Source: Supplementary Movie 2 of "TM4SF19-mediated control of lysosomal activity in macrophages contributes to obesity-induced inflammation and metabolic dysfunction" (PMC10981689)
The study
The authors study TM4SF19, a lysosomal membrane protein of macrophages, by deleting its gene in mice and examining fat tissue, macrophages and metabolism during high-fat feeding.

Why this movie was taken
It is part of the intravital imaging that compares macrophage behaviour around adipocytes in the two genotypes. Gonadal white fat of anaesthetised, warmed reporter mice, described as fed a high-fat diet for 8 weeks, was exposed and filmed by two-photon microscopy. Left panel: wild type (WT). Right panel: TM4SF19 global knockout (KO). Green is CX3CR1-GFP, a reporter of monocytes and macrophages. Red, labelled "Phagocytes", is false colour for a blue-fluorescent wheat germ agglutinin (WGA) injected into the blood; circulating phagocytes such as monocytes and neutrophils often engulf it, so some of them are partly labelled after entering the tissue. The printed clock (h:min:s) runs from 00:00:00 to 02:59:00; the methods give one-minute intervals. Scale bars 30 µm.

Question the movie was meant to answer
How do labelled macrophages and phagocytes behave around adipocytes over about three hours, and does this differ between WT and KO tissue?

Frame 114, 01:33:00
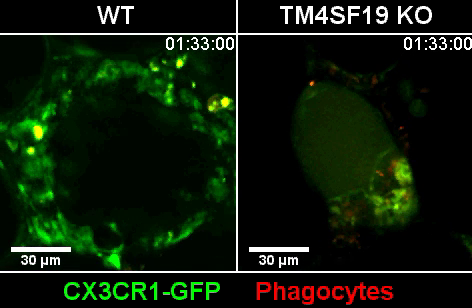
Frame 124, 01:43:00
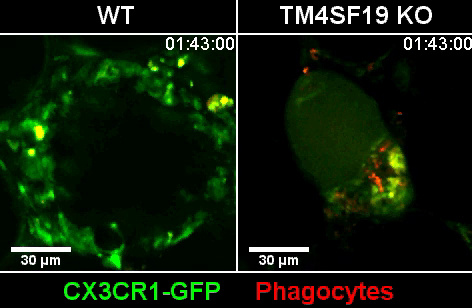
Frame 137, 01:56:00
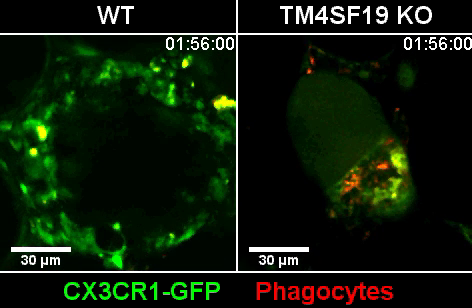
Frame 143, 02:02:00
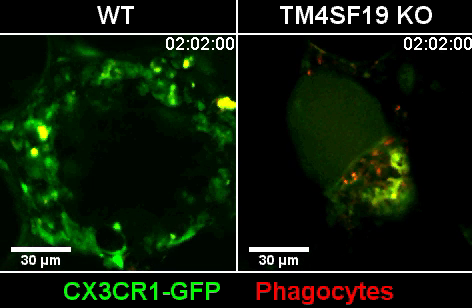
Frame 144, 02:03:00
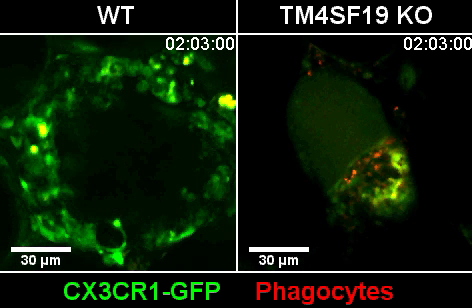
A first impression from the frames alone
Two convex pockets join and flatten into one thin, straight GFP front. Frames: two rounded GFP arcs bulge into the even interior at 01:41–01:42. The border around the WGA clusters breaks up at 01:43, and a nearly straight thin GFP line spans the body by about 01:48–01:50. Inference: this resembles coalescence, with a partition opening and the interface then relaxing. It could be macrophages fusing or sealing their margins into a shared compartment, or a liquid lipid face straightening once the cells join. Macrophages are known to fuse into giant cells in some settings, but fusion is not shown here. The view jump at 01:42 is a real concern, although both arcs are still visible after it.

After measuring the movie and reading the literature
Two feeding pockets merge inside a dying adipocyte
In one fat cell being eaten, the wedge of leftover cell body between two immune-cell pockets disappeared within about four minutes, just as a dye-labelled immune cell appeared beside it, and the ragged eating front became one straight line.

This rests on one event in one fat cell. Three tests it needs could not be run: a z-stack to show that the pockets join in depth, membrane or nuclear labels to show fusion, and repeats to show cause. One test came out against part of it: a smaller straightening in the same cell happened with no WGA-labelled cell nearby.

In the knockout panel, phagocytes are hollowing out one end of a large, evenly glowing body, which the authors identify as an adipocyte. For at least ten minutes before 01:42, two rounded, GFP-edged pockets push into it. Between them a wedge of body still reaches the GFP-bright cell mass.

The reader's observation is real. The wedge was 9-11 µm deep in frames 118-122, 14 µm at 123, 5.8 at 124, 1.2 at 126 and about zero by 135. The pockets do not sink and flatten. Their crests barely move; the wedge disappears, and with it about 95 µm2 of body in this plane.

The view jump at frame 123 is mainly a 5.4 µm sideways move. After correction the region matches the frame before almost as well as ordinary neighbours, with the notch still present. The main loss comes later, and shifting the alignment by two pixels does not remove it. At frames 97-102 two small arcs became one line with no jump. A depth change cannot be excluded from one plane.

A WGA-labelled cluster is essentially absent from the notch in all 19 frames 105-123, is there at 124, and the main loss follows one frame later. It then moves along the front at about 0.7 µm/min, crossing the old wedge position at 127-128. This supports an opening. Whether it freed the wedge is open: it appears just after the jump, crosses after most of the wedge has gone, and the earlier episode had no WGA. A lipid face pulled straight after detaching is the main rival. The line becomes irregular again after about frame 150. Macrophage fusion is not shown.

Fig. 5J of the source outlines two zones at 01:00 and one straight-fronted zone at 02:00, without the joining; Fig. S7 shows only still crown-like structures. Related papers describe ringed or fragmented lipid remnants, digestive compartments, giant cells, and neutrophils burrowing into dead liver cells; in the passages I read none shows this event. The WT panel and Movie 1 offer no comparable body.

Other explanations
1. Depth or view artefact. For: 5.4 µm jump at 123, slight brightness change, WGA signal appearing just after it. Against: notch present and deeper (14 µm) after the jump; main loss at 124-126 with no further shift; survives 2 px realignment; jump-free analogue. About 15%.

2. Macrophage fusion. For: known in obese fat (PMC8603524). Against or missing: no membrane or nuclear label; WGA and GFP stay grainy and distinct behind the line. About 10%; cannot be tested here.

3. Passive relaxation of a detached lipid face. For: straight edge, quick change, and the WGA-free straightening at 97-102. Against: crests did not recede although about 95 µm2 of body left the plane, unless it flowed in depth; minutes are slow for a free oil surface (established physics). About 35%; compatible with joining, and the main rival to a WGA-cell trigger.

4. Cells actively lining up their edges. For: thin GFP-bright line. Against: irregular again by about frame 150. About 15%.

5. Local digestion (exophagy, PMC4878183). No pH or lipid readout; possible contributor.

The shares overlap.

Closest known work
Nearest: PMC10981689 (source, opened): same body, end states outlined in Fig. 5J. Left as new: the few-minute joining itself and the WGA arrival beside the wedge.

PMC8179930 (opened): live fat explants; small lipid remnants taken up, medium ones fragmented, those above about 25 µm mostly ringed, over hours to days. Same: live macrophages on lipid remnants. Differs: passages read show no internal pockets joining.

PMC10511239 (opened): neutrophils burrow into dead hepatocytes and eat from inside. Same: phagocytes inside a dead cell. Differs: cell type, no joining pockets or straight front in passages read.

PMC8603524 (opened): review of multinucleated fat-eating macrophages. Same: fusion idea. Differs: no such event in passages read.

PMC4878183 (opened): sealed digestive compartments at dead adipocyte surfaces. Differs: small, external, not merging.

PMC12848297: search result only, not opened.

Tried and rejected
Whole-panel registration was locked by static borders; replaced by sub-windows. Two edge tracers visibly missed the arcs and were discarded. A check failed on a software argument. Exact duplicate frames only among 13-20, before clock zero. Outliers of the third tracer were median-filtered. WGA as a general requirement for straightening was tested and came out against: none in the 97-102 episode. A WGA trigger was lowered from 40% to 30% for that reason. WT and Movie 1 contain no comparable body.

